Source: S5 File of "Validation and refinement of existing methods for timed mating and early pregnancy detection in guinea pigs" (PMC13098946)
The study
The authors set out a protocol for timed mating of guinea pigs, using daily checks of the vaginal membrane, vaginal cytology and ultrasound. They also dissect embryos from the uterus at set days of gestation, from E15 to E27, to document their form.

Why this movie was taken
It accompanies the morphological description of early embryos. It shows one isolated guinea pig embryo at embryonic day 17 (E17); no experimental treatment is described. In the protocol, embryos are freed by removing the surrounding layers step by step: parietal yolk sac, visceral yolk sac, then amnion. The movie is a single colour view; no fluorescent marker or stain is mentioned, so colours appear to be natural. In the paper's still images of isolated embryos, the head is to the left and the caudal region to the right; the movie's orientation is not stated. There is no printed clock, label or scale bar, and the frame interval and playback speed are not given. Strain and sex are not stated.

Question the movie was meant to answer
What can be seen of the form of an isolated embryo at this stage, and does anything in it move?

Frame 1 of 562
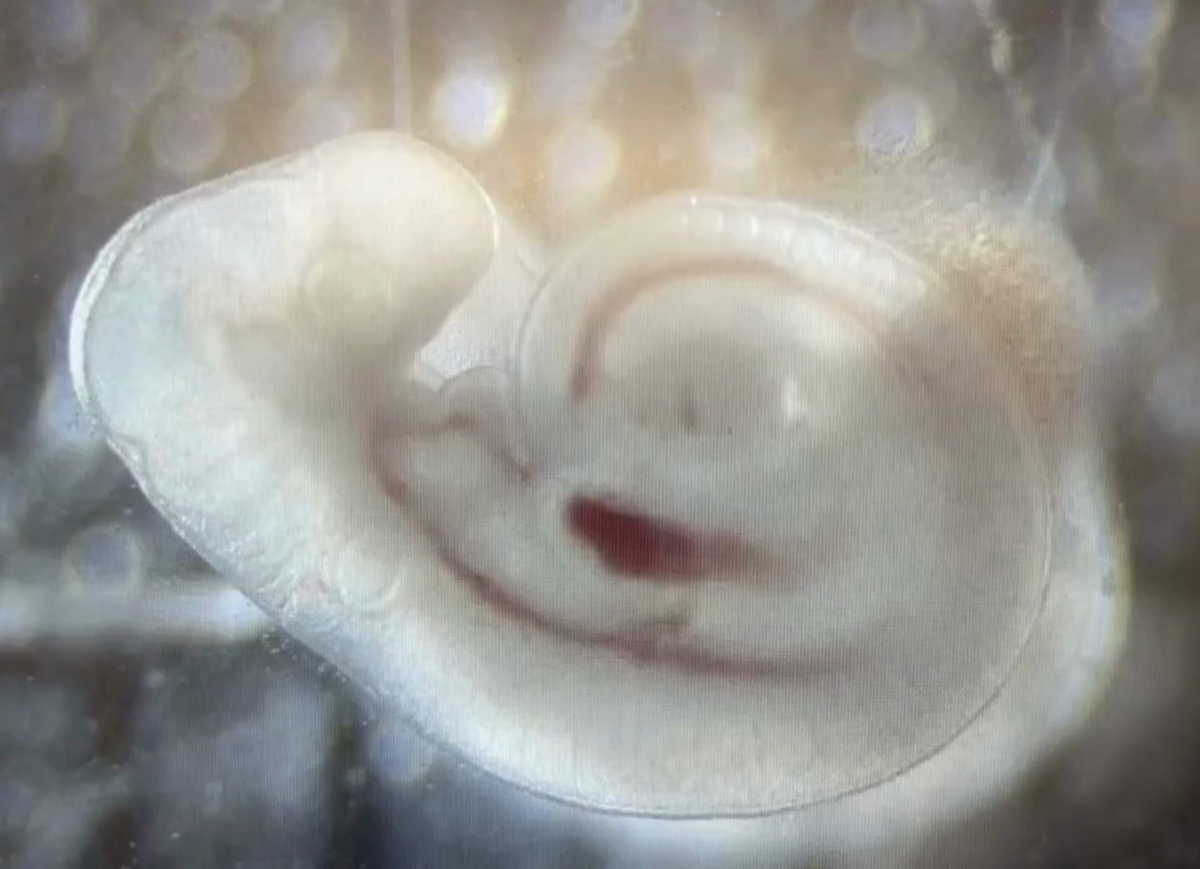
This guinea pig embryo is in early organ formation, when its heart and vessels must already carry blood between the body and the yolk sac and developing placenta. Its neural tube is building the brain and spinal cord, while paired somites beside it will supply vertebrae, muscle and dermis.

The body is strongly flexed: the head bends forward at one end, with translucent brain swellings and a faint rounded outline that is probably the optic vesicle. A second ring beside the hindbrain may be the otic vesicle. Small bulges under the head fit pharyngeal arches, and the tail curls back toward them, with blocklike somites along its outer edge. A fuzzy mass beside the caudal trunk is probably remaining extraembryonic tissue.

Haemoglobin in the embryo's red cells supplies natural contrast. A blood-filled line follows the trunk and another follows the curled tail, probably the dorsal aorta in both stretches. The dense pool of blood behind the arches probably lies in a heart chamber or the venous inflow to it.

The movie tests whether the heart still beats and moves blood after isolation. The embryo looks intact and holds blood, but one frame cannot distinguish circulating from stalled blood.

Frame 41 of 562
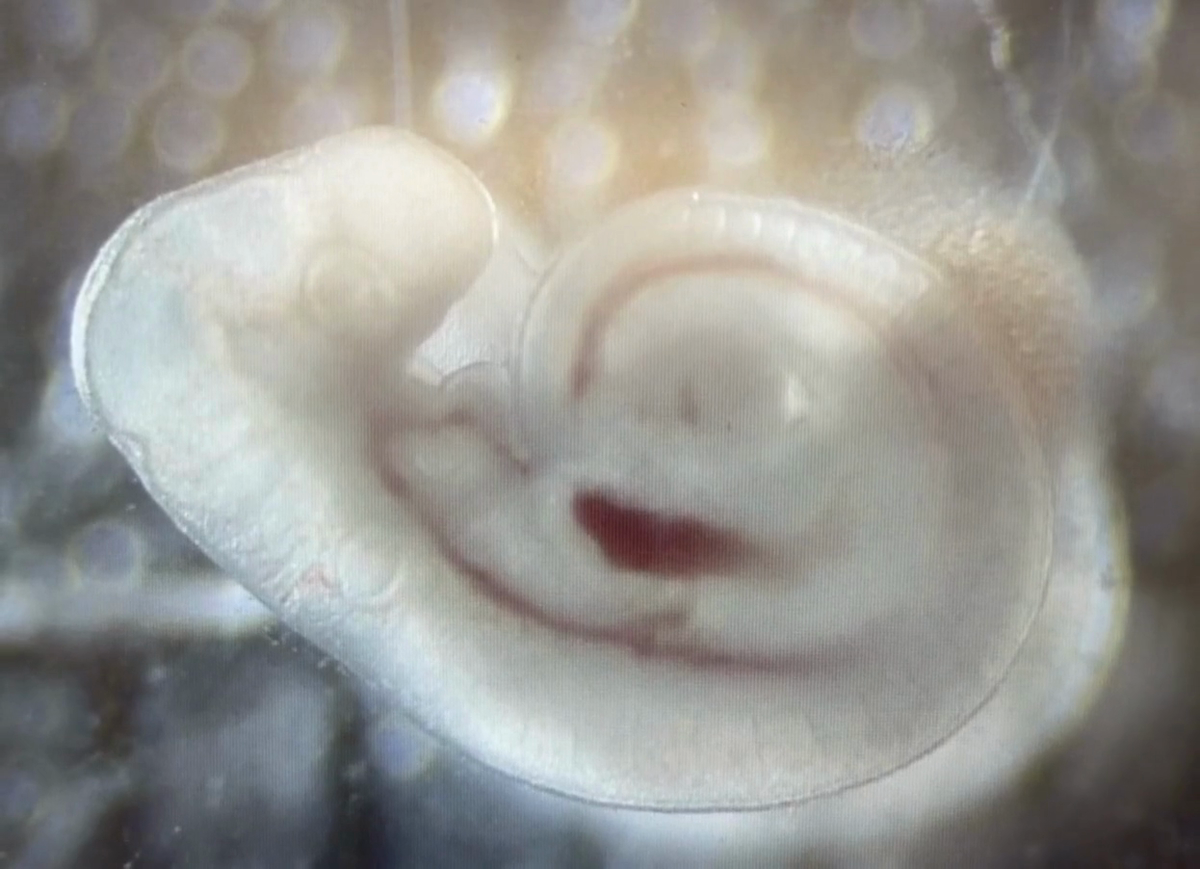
The heart contracts once here. Up to about frame 25 the blood pool in the presumed chamber or inflow keeps a dense, blunt head end and a pale tailward taper. Then, within about ten frames, the head end pulls back from the arches and thins, while the part toward the tail fills and darkens; the change is greatest near frame 40. Blood settling in a stalled heart would drift gradually, and a focus or dish shift would move the neighbouring vessels too, but the arch and trunk vessels stay as they were. Contracting heart muscle is the likeliest cause, although the wall itself is not resolved.

The stroke seems to push blood tailward within the pool, not out of it: the pool's total blood signal does not fall, and the presumed aorta and tail vessel show no pulse. Probably the chamber contracts weakly, or its outflow meets little forward flow, as could follow loss of the yolk sac and placental circuits.

The eye rudiment now shows a ring within a ring, strengthening its earlier identification and perhaps marking an early optic cup or lens.

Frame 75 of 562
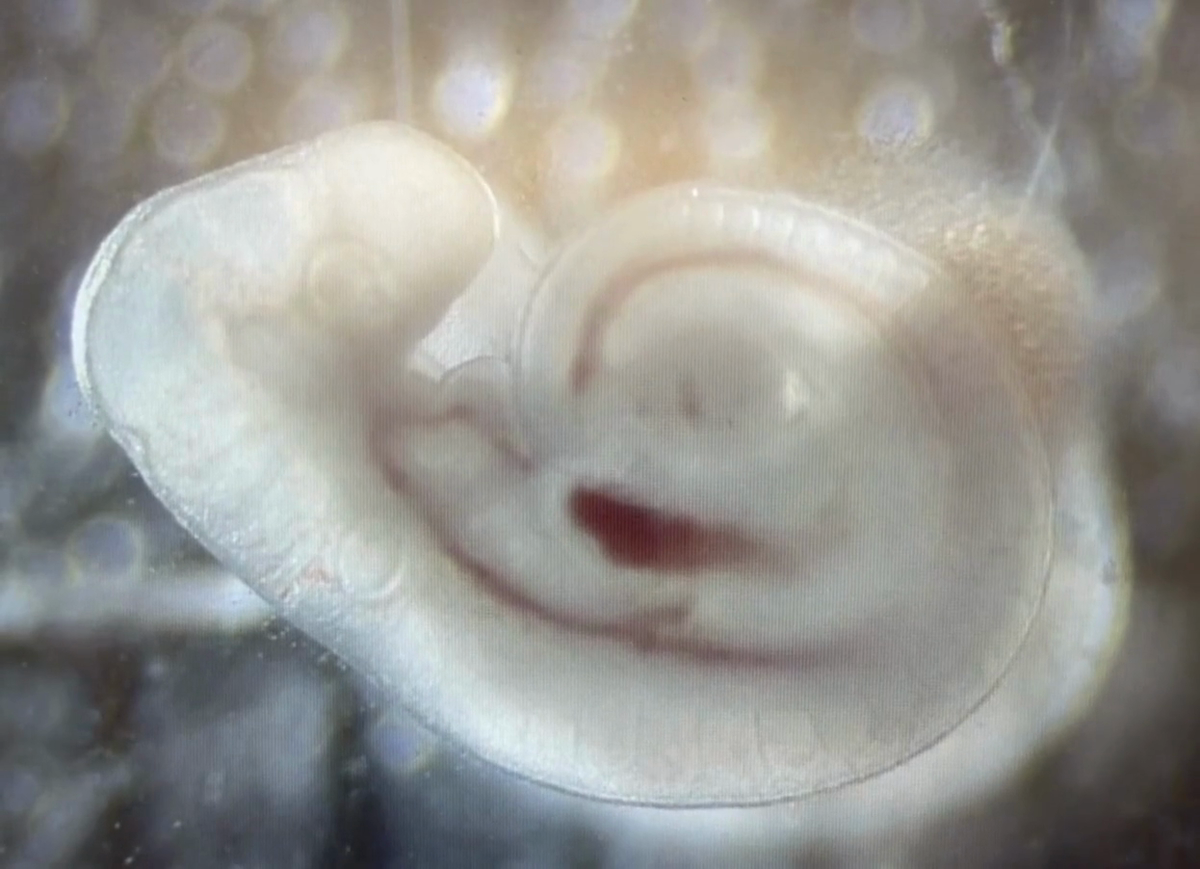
The heart relaxes after its contraction, and the blood returns to its resting arrangement. The tailward part of the pool empties back toward its pale taper, about halfway by frame 52 and most of the way by the end, while the blunt head end refills and moves back toward the arches. The return takes several times longer than the stroke that displaced the blood. That fast-then-slow asymmetry is what a muscular contraction followed by relaxation and passive refilling would give, and it argues against settling or rocking.

The whole embryo also slides slightly, but its surroundings slide in the same direction, so most of that belongs to the camera or dish; the change in the pool remains when the shift is allowed for.

The presumed aorta and the tail vessel keep their filling and course, so no recoil or pulse is visible beyond the pool. The head, arches and somites keep their form, with no sign of body-wall or limb movement.

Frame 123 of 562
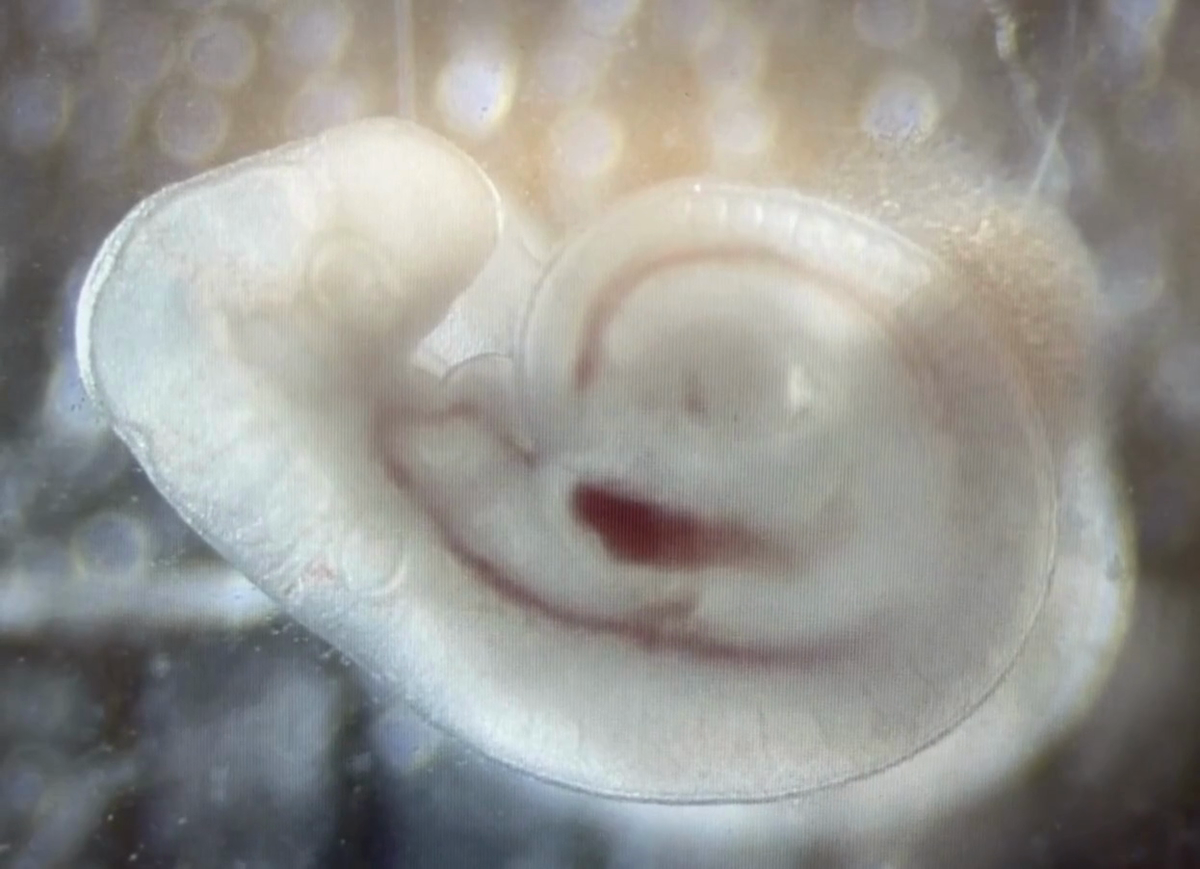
The heart rests between beats. By now the blood pool in the presumed chamber or inflow has almost completed its return, and it keeps a blunt, dense head end and a thin taper toward the tail, with no new contraction. The slow shift of the whole embryo is mostly shared by its surroundings, so it is not a body movement.

The presumed aorta, the tail vessel and the fine vessels near the arches keep their filling too. A small blood-tinged patch beside the probable otic vesicle, perhaps a superficial capillary network or a minor bleed, is also steady. Having contracted once, the heart is now either in a long diastolic pause or has stopped after a last beat. Cooling and loss of the placental supply could lengthen such a pause by slowing the pacemaker. Steady flow in evenly filled vessels could still escape notice.

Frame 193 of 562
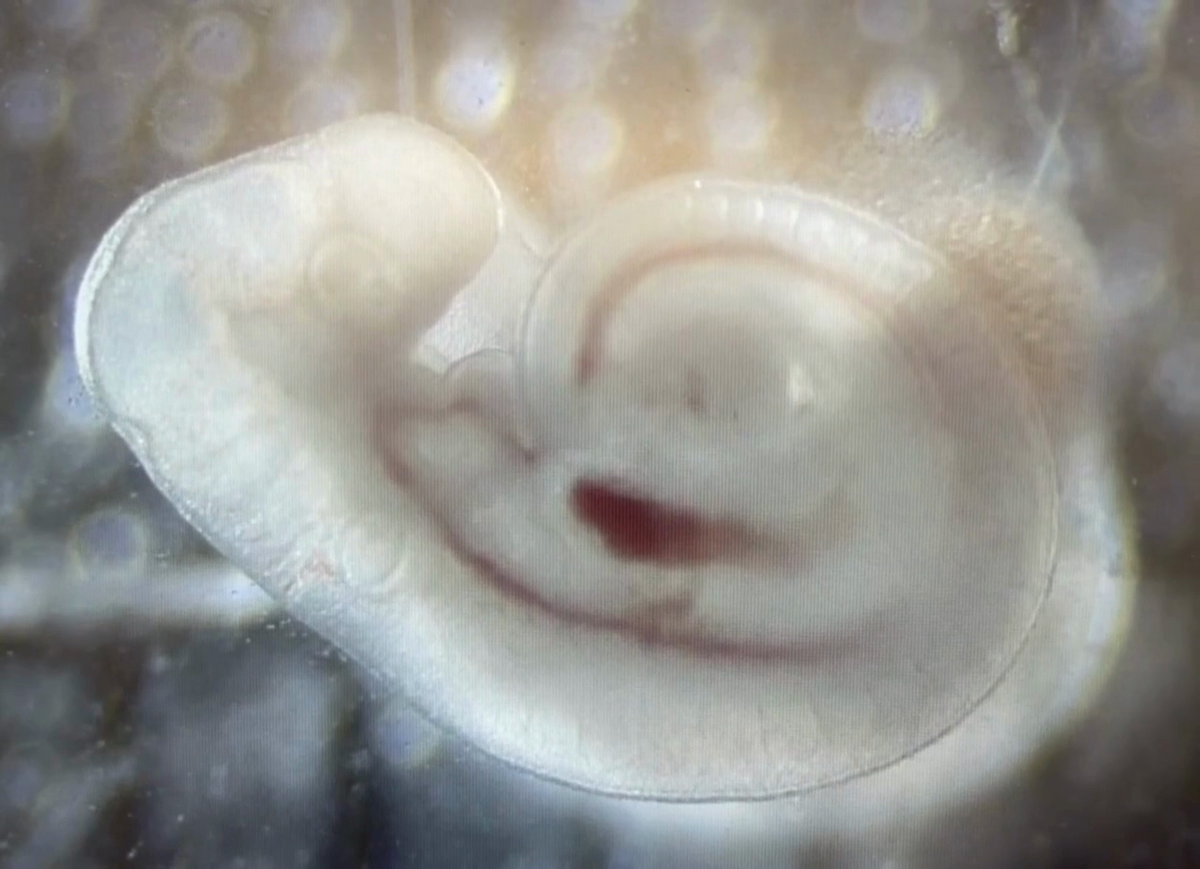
The heart stays in its resting pause. The blood in the presumed chamber or inflow holds its blunt head end and tailward taper throughout, and no contraction interrupts it. More than 150 frames have now passed since the onset of the single beat seen so far, so the heart is beating very seldom, or that beat was its last.

The red cells show no visible displacement in the trunk and tail vessels. Near the arches, the trunk vessel bends into a curved branch toward the ventral side, as a pharyngeal arch artery would in joining the heart's outflow to the dorsal aorta; this supports the aorta reading without proving it. A short blood-tinged spur between the pool and the trunk vessel could be a venous link to the heart. If it really joins the trunk line, part of that line would be a cardinal vein overlying the aorta; its connections are unclear. The brain swellings, eye rudiment and somites keep their form.

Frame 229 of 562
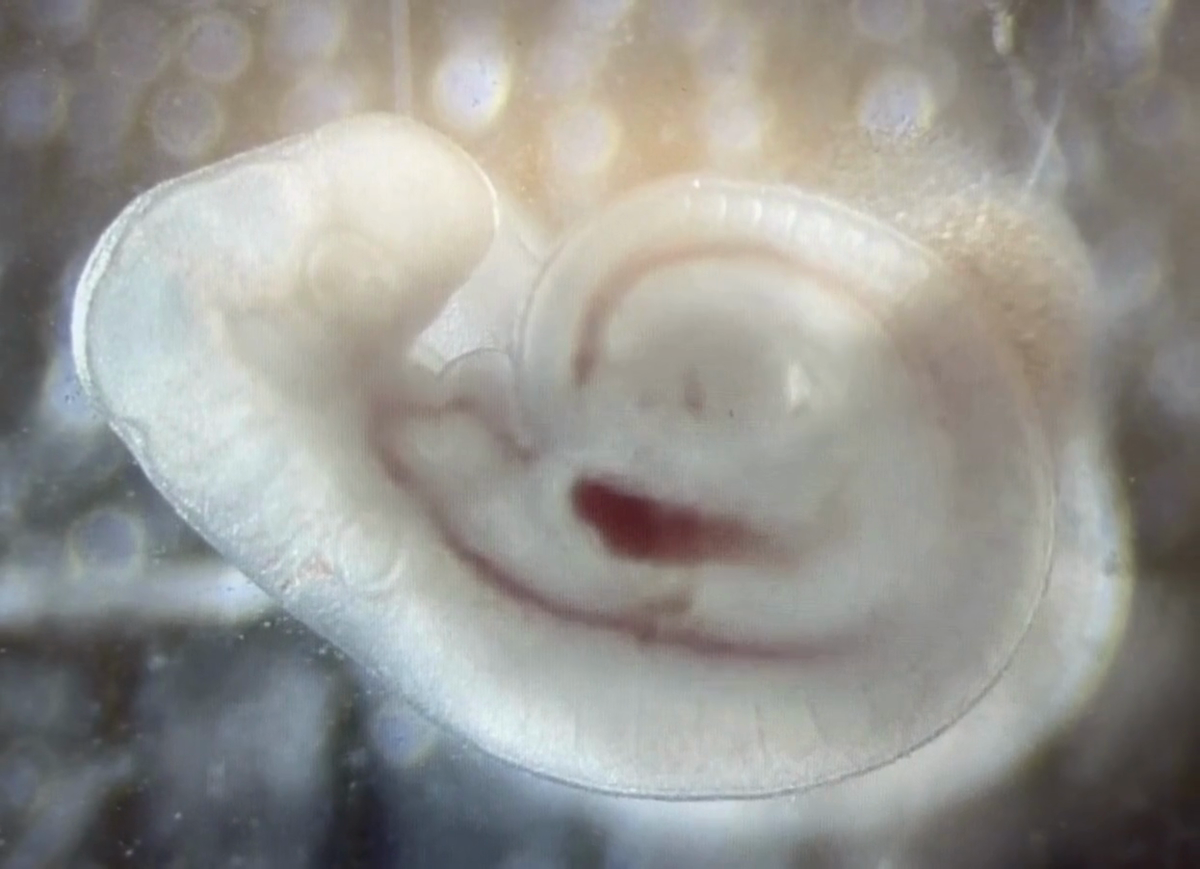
The heart contracts a second time. From about frame 197, over some ten frames, the blunt head end of the blood pool again thins and pulls away from the arches, while the tailward part fills, peaking near frame 208; by the end the blood is about halfway back. The stroke has the same place, direction and size as the first and comes about 170 frames after it. A repeat this exact makes a heartbeat much the best explanation and shows that the heart had only been pausing. The presumed aorta, arch vessel and tail vessel keep their filling, so this beat too shifts blood within the pool without a visible pulse.

The embryo and its surroundings shift together late in this stretch, so that small displacement comes from the camera or dish, and there is no evidence of body movement.

The head is still, and its form is informative. A notch in the dorsal outline probably marks the midbrain–hindbrain boundary, and faint cross-ridges between it and the probable otic vesicle could be rhombomeres, the segments that pattern hindbrain neurons and neural crest. The pale zone on the head side of the notch is probably a thin-walled, fluid-filled brain vesicle.

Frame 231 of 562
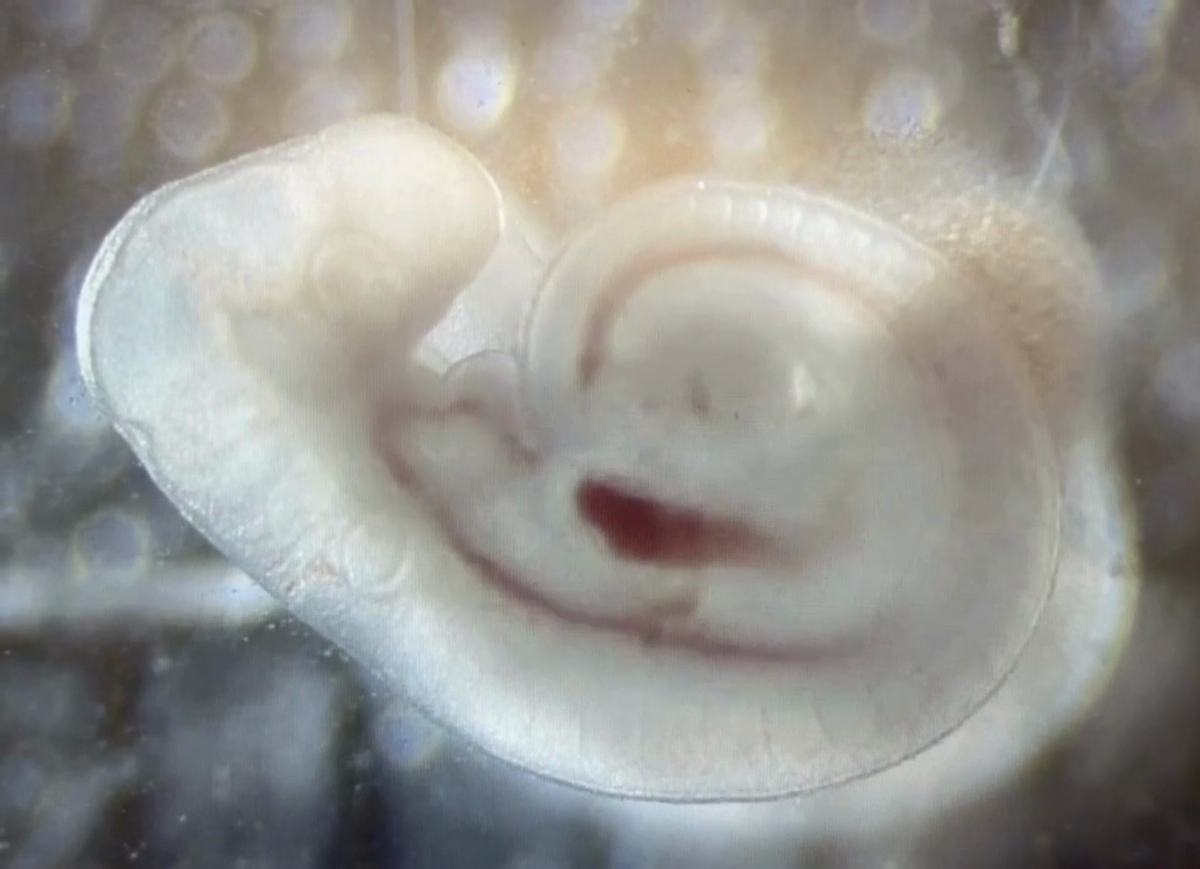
The heart is partway through relaxing, and two frames are too few for the blood to move noticeably. The pool keeps the same halfway arrangement, fuller toward the tail than at rest, and the trunk, arch and tail vessels stay equally filled. The head, trunk and surroundings all jump together by a similar small amount, so this is again the dish or camera shifting rather than muscle activity.

The near-absence of change fits the slow return that followed the first beat; only a stroke as abrupt as the contraction itself could show over so short a span.

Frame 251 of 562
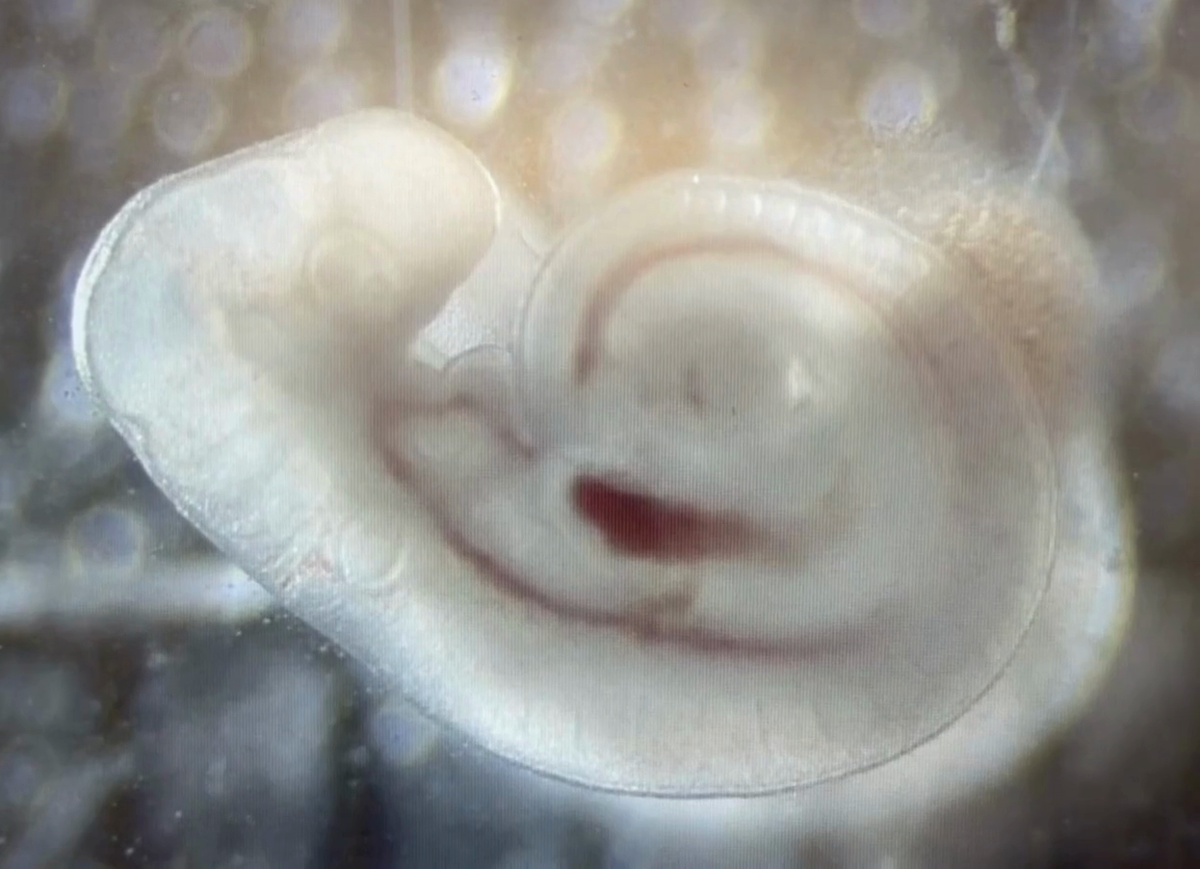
The heart goes on relaxing from its second beat. The tailward part of the pool continues to thin toward its pale resting taper, and the dense, blunt head end refills toward the arches, so by the end roughly three-quarters of the displaced blood signal has been restored. No new contraction occurs. The trunk, arch and tail vessels hold the same filling, so the returning blood is not drawn visibly from them; it probably moves back within the same chamber or between connected chambers.

The brain vesicles, midbrain–hindbrain notch, eye and otic rudiments keep their spacing while the embryo and its surroundings shift together, so the head is not flexing. A fine line pattern across the whole view suggests the movie was recorded from a display, so slight changes in brightness or sharpness should not be read as blood flow. A repeated beat shows that heart muscle and its pacemaker remain excitable, though the stillness of other tissues says nothing either way about their cells.

